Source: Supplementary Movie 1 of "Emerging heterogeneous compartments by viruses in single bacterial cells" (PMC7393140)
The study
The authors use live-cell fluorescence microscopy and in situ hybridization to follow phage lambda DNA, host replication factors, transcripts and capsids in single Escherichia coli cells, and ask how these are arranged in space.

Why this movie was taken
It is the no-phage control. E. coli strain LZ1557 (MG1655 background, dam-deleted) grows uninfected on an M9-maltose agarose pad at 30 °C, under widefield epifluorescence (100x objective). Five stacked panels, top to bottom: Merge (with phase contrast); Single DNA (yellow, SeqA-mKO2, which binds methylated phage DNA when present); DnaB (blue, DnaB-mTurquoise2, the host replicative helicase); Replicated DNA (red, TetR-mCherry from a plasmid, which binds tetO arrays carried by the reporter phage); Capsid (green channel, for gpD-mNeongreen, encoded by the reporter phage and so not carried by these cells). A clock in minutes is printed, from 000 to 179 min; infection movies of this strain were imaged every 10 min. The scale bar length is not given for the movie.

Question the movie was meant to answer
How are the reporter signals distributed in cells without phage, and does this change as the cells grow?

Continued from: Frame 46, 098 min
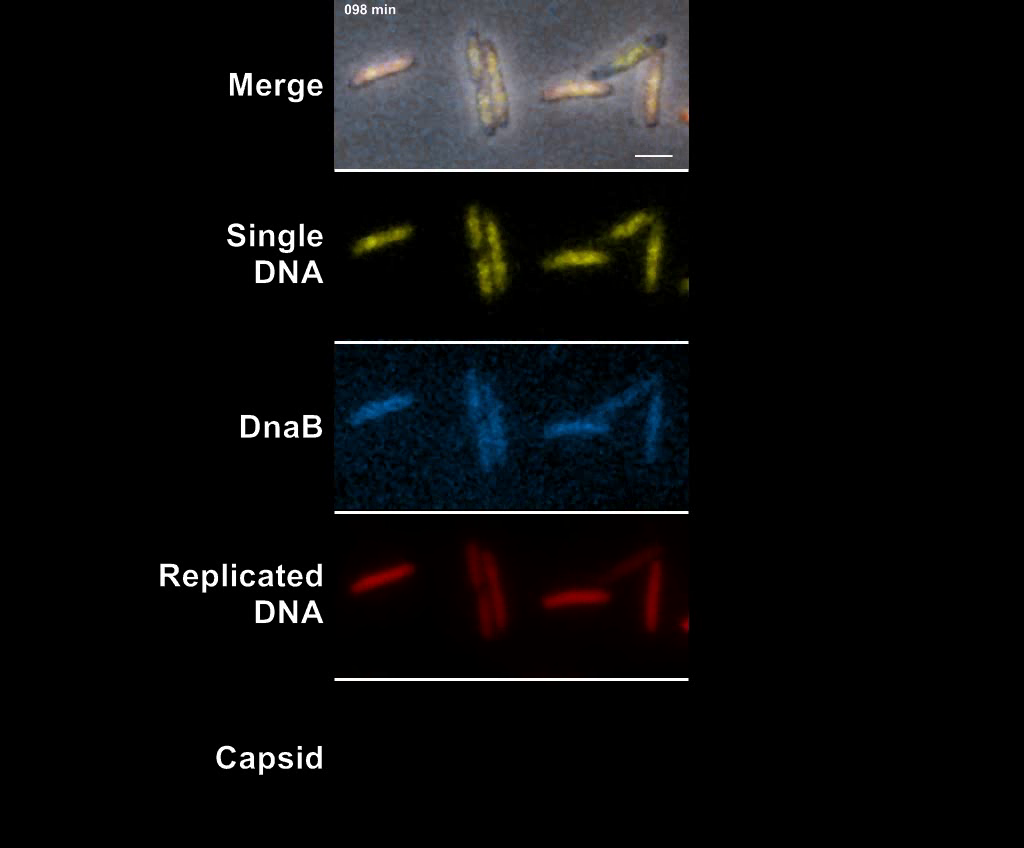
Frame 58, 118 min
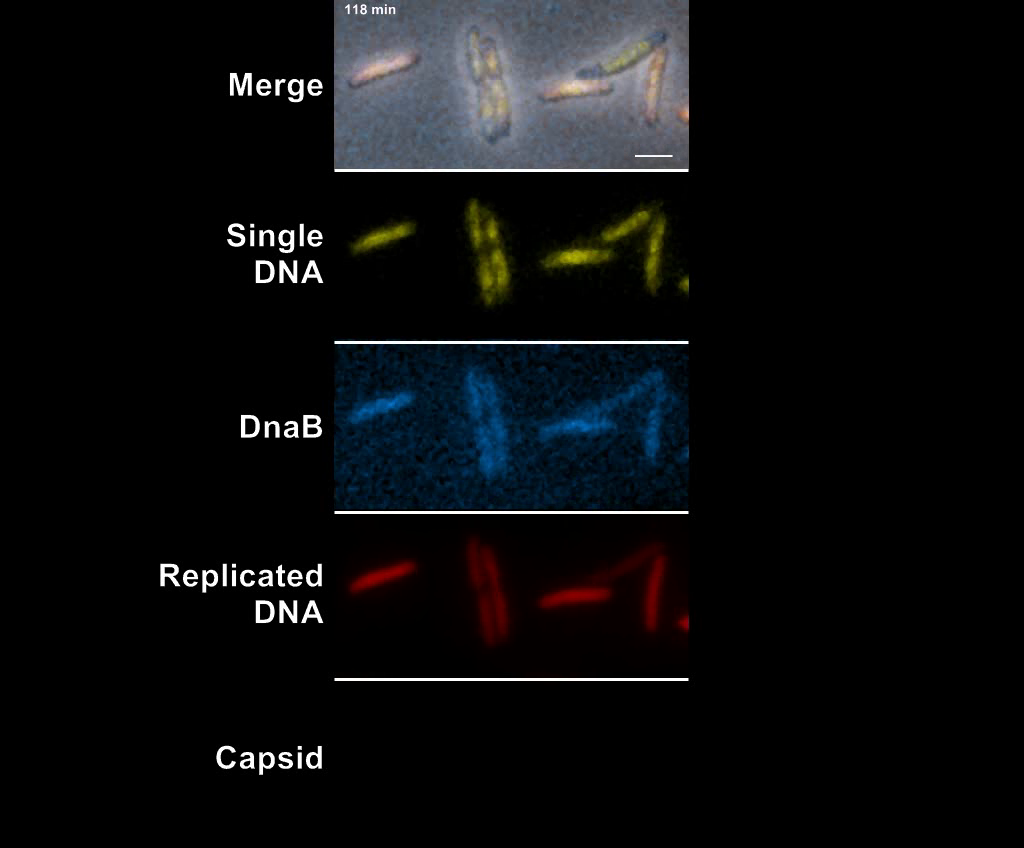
The second paired cell now appears to be starting its own division, well over an hour after its neighbour showed a midcell constriction. SeqA has cleared from near its middle, leaving a gap between two nucleoid-rich halves, and TetR there has slipped to about 0.8 of the flanking level, from about 0.9 at 108 min. A septum beginning to close between segregated nucleoids would explain both. The neighbour's TetR gap is unchanged, and since the two constrictions lie almost side by side, the phase outline shows a break across the whole pair.

The paired cells have grown fastest, by roughly a tenth or slightly more since 98 min, while the isolated rods have gained about 4 to 9%.

One SeqA lobe near a pole of the pair brightened and compacted at 108 min, then evened out by 118 min. It probably reflects nucleoid rearrangement or focus, and shows that a brief SeqA concentration can arise without phage DNA.

DnaB looks stronger in the isolated rods, but the empty pad brightens by as much, so this does not show more helicase in the cells. DnaB stays grainy without a discrete focus, and TetR forms none, so added growth has not produced phage-like clustering.

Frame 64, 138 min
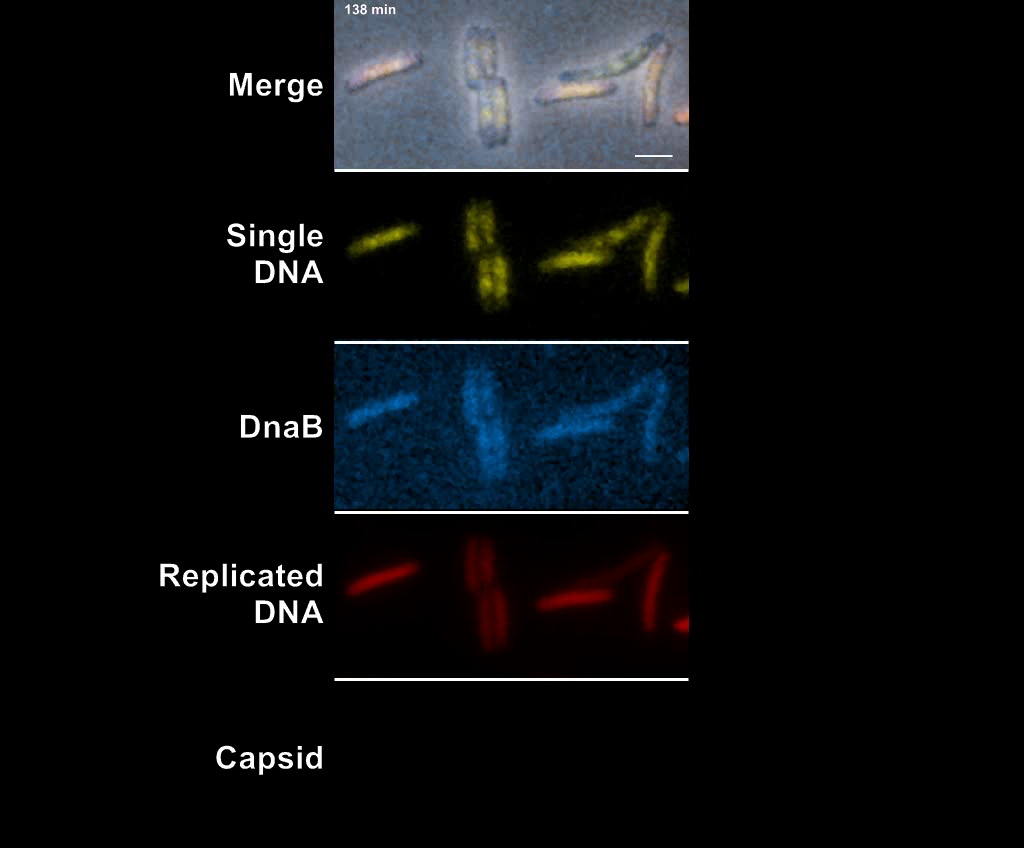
The second paired cell has now divided too, giving two side-by-side pairs of daughters. Its midcell TetR fell to about 0.6 of the flanking level at 128 min, the same depth its neighbour reached by 50 min. By 138 min TetR breaks there, the phase outlines show facing poles, and one daughter pair has shifted sideways past the other. That order fits septum closure followed by daughters pushed out of line as they grow end to end. The two mothers closed their septa roughly 80 minutes apart, but the first cell's daughters stayed in line until now, so compartment formation preceded visible separation by a long interval.

Every daughter inherits SeqA-labelled material and diffuse TetR, as expected if SeqA follows segregating nucleoids and TetR is shared through the cytoplasm. Two SeqA lobes in one daughter of the first cell at 128 min have become a single mass at 138 min, so they do not show a new segregation.

The TetR-poor cell has lengthened alongside the isolated rod, and their signals now overlap. DnaB and TetR still form no distinct foci, so division itself does not create a phage-like pattern.

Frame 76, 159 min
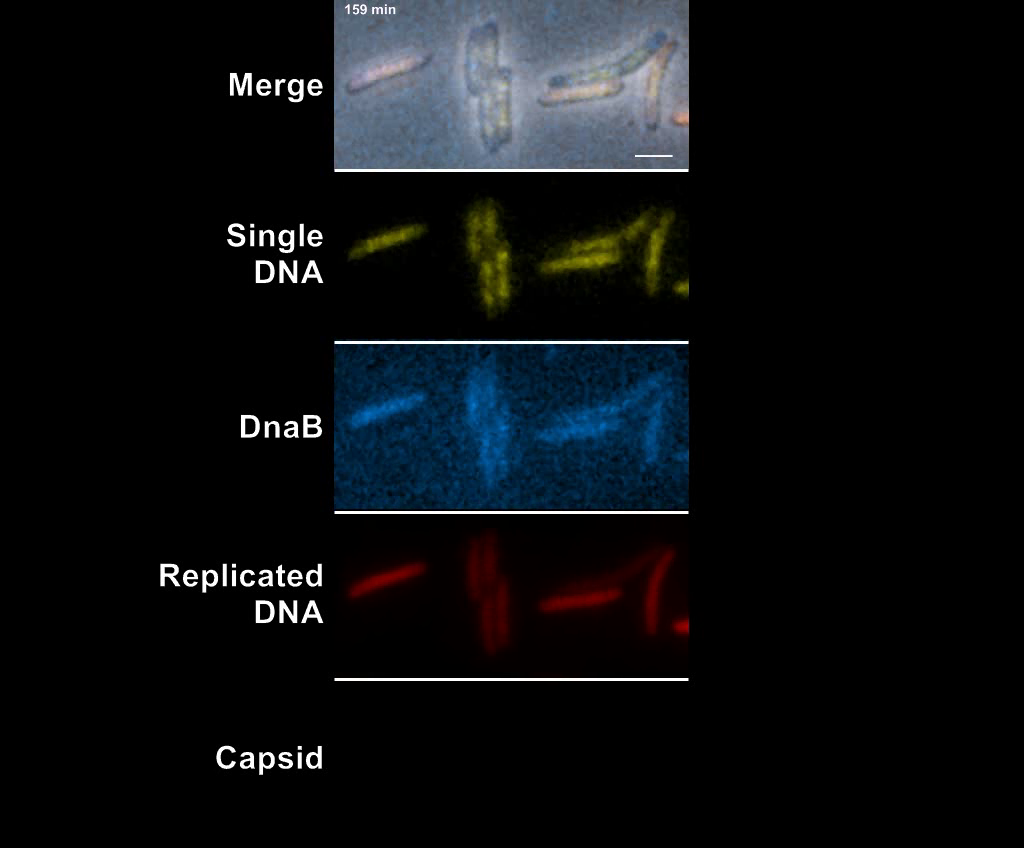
The daughters keep growing and sliding past one another, which strengthens the case for completed division. Their summed length rises by roughly a seventh since 138 min, and one long daughter of the later-dividing cell now lies partly alongside the opposite pair, as expected when separate cells elongate end to end and buckle out of line on the pad. One lower daughter again shows two SeqA lobes, but it held a single mass at 138 min, so a second segregation remains uncertain.

The TetR-poor cell now lies more clearly beside the isolated rod. Its SeqA forms a long band in that half and a shorter one beyond the bend, with a dimmer stretch between, so it may be separating nucleoids. TetR shows no clear break at the bend, although glow from its brighter neighbours limits that test.

TetR is slightly dimmer in the daughters and in the isolated rods alike, as bleaching and dilution by growth would give. DnaB stands out less mainly because the pad background keeps rising. Neither forms a persistent focus, even after division.

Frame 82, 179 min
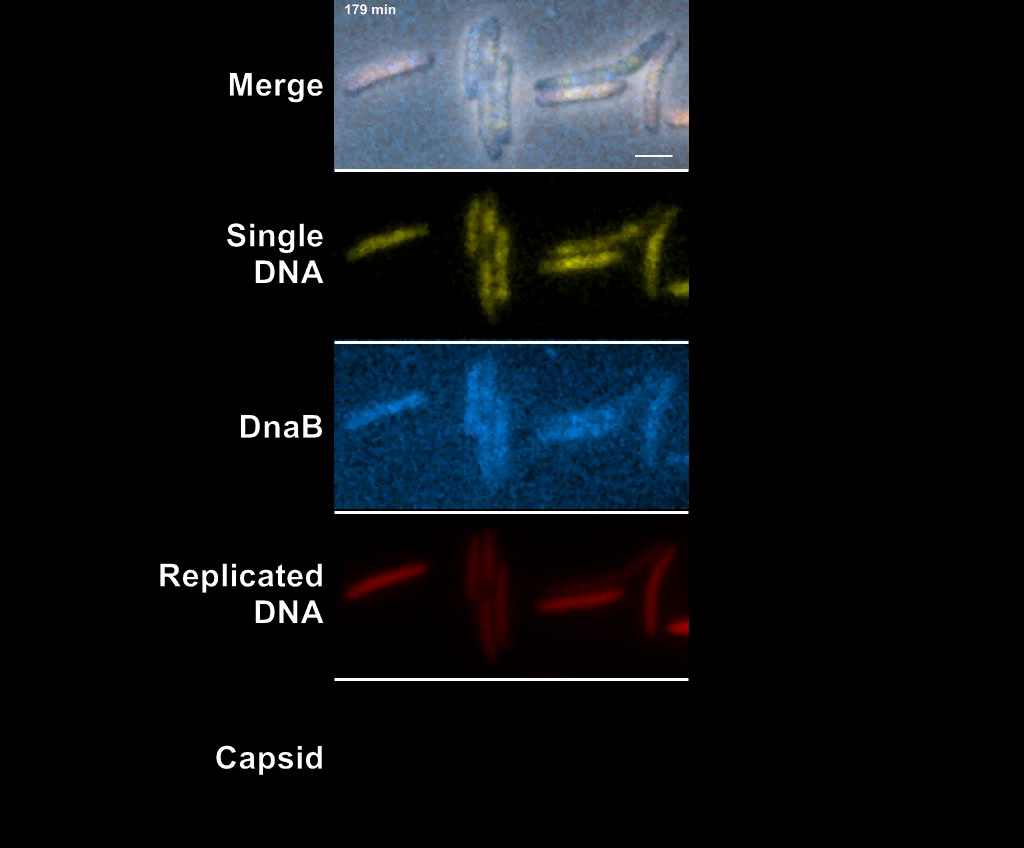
The daughters keep elongating without dividing again. Their summed length grows by roughly another eighth, led by the daughter sliding past the opposite pair. The three isolated rods gain about 5 to 9% in this interval. Across 179 minutes they have lengthened about 1.7 to 2 times without a midcell TetR break, so growth and division timing both differ among cells sharing one pad.

TetR is clearly dimmer in the fast-growing daughters than in the slower rods, but the pair was already dimmer at 0 min and has since faded in nearly the same proportion. The contrast therefore mostly reflects starting expression or plasmid content; dilution by faster growth is not shown.

SeqA became locally brighter in the rod beside the TetR-poor cell at 169 min and was redistributed by 179 min, probably through nucleoid rearrangement or focus. In the TetR-poor cell, the SeqA-poor stretch at the bend persists at 169 and 179 min, which supports two separated nucleoids. TetR still shows no clear break there.

DnaB remains grainy against a brighter pad, TetR is diffuse without foci, and the capsid panel stays black. Over the whole movie, growth and division rearranged nucleoid-like SeqA but created no lasting phage-like clusters.

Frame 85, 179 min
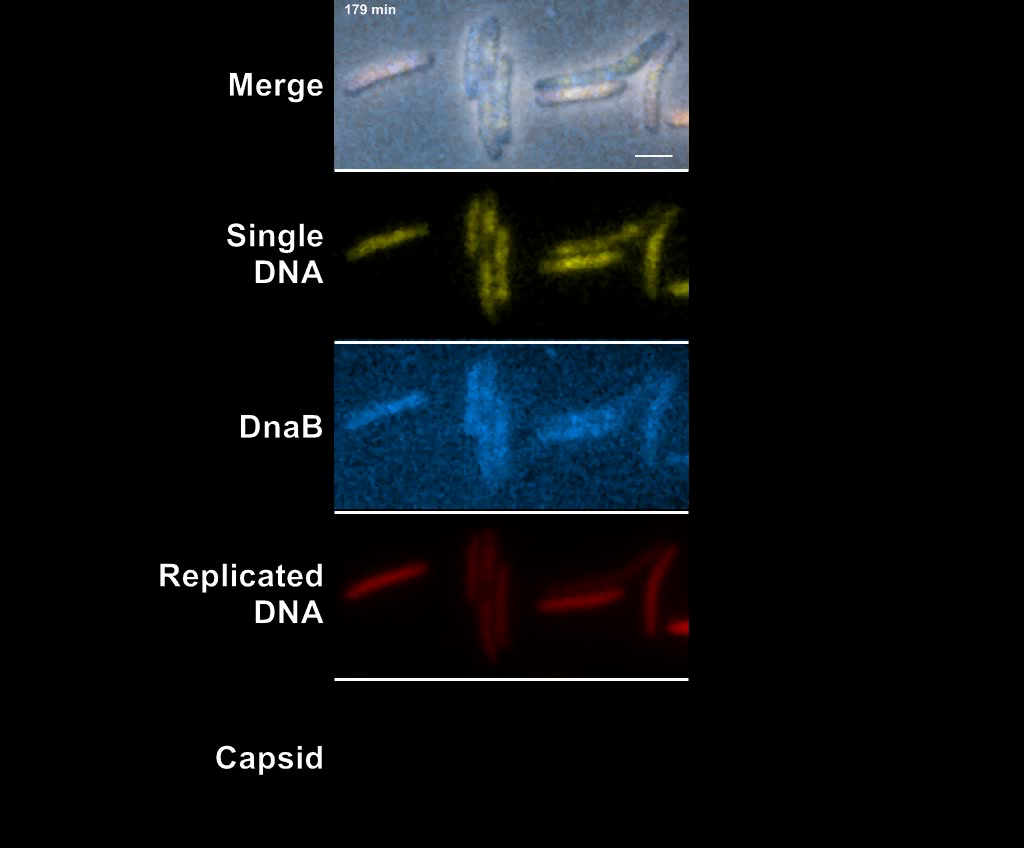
The cells have not changed, because the clock still reads 179 min and this is the last time point held on screen. The daughters keep their lengths and offset positions, and SeqA, DnaB and TetR keep the distributions already described. This steadiness says nothing new about whether growth has stopped or whether the patterns are stable.

The control's answer therefore rests on the earlier time points. Without phage, SeqA stays in interior bands or lobes that probably follow the unmethylated nucleoids, while DnaB and TetR remain diffuse through elongation and one round of division. Brief SeqA brightening did occur, so in infected cells a single bright patch would be weaker evidence of phage DNA than a compact focus that persists. The noisy DnaB signal could also hide small helicase assemblies at host forks, so their absence is not shown here.

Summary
This strain lacks Dam, so the host cannot methylate SeqA's GATC sites, and without phage TetR has no tetO array to bind. From 0 min, SeqA lies in interior bands or lobes that probably follow nucleoids, while DnaB and TetR fill the cells. The two paired cells divide far apart in time. One holds two SeqA lobes from the start; its midcell TetR and DnaB thin at 40 min and reach about 0.6 of the flanking level by 50 min, then stay there, which fits septum closure or near-closure. The other shows a SeqA gap and a slight TetR dip at 118 min and reaches the same TetR depth at 128 min. By 138 min the daughters of both have been pushed out of line, and by 179 min they lie partly alongside each other.

All cells elongate slowly. The paired cells would double in about 125 to 145 minutes and the three isolated rods in about 180 to 235. Those rods lengthen 1.7 to 2 times without a midcell TetR break, passing the length at which the first paired cell septated. SeqA and TetR fade in all cells, with one shared step between 50 and 61 min that points to focus or illumination.

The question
The movie answers this partly. Without phage, SeqA is nucleoid-like, and TetR and DnaB are diffuse with no persistent foci (0, 20 and 68 min). Growth and division rearrange SeqA and share both SeqA and TetR among daughters, but create no lasting phage-like cluster (138 and 179 min). TetR gives the clearest result: it is smooth in every cell, and its only lasting gaps mark septa. SeqA is less clean, because compact lobes (0 and 20 min) and brief brightening (108 and 169 min) occur without phage. DnaB is weakest: the pad background rises strongly after about 90 min, so small assemblies at host forks could be missed. The capsid panel is black throughout, so no signal rises above its display floor; weak signal could be hidden. In the paper's lytic movie of the same strain, compact SeqA and DnaB spots are present by 20 min and capsid signal by 140 min, though with different display contrast. Few cells are seen here, and only the pair clearly divides.

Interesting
1. TetR level and growth may be linked. The TetR-poor cell (roughly 2.5-fold longer) and the fairly dim pair grow faster than the three brighter rods. The pair was dim from 0 min and fades in nearly the same proportion as the rods, so dilution during the movie does not explain the difference. Plasmid or TetR-mCherry burden could slow growth, but the brightest rod is not the slowest. Low confidence: few cells, with overlap. Test: correlate initial TetR with growth rate in many cells, with and without the plasmid.

2. Division size varies widely. The first paired cell septates when shorter than the isolated rods finish, while the TetR-poor cell ends longer than either mother at division. That cell keeps a SeqA gap at its bend from 159 to 179 min, suggesting separated nucleoids, with no clear TetR break. Delayed division is possible, perhaps through the DNA repair deficiency of dam cells (PMC5303824), but nothing here reports damage. Low confidence. Test: membrane dye, FtsZ and an SOS reporter.

3. SeqA keeps a nucleoid-like pattern although earlier work treats unmethylated host DNA as unlabelled in such strains (PMC5303824). SeqA binds unmethylated DNA more weakly than hemimethylated DNA (PMC13337833), so weak binding is possible, as is retention through other nucleoid contacts. Moderate confidence in the pattern, low in its cause. Test: co-image a DNA stain or HU fusion, and use a DNA-binding-deficient SeqA.

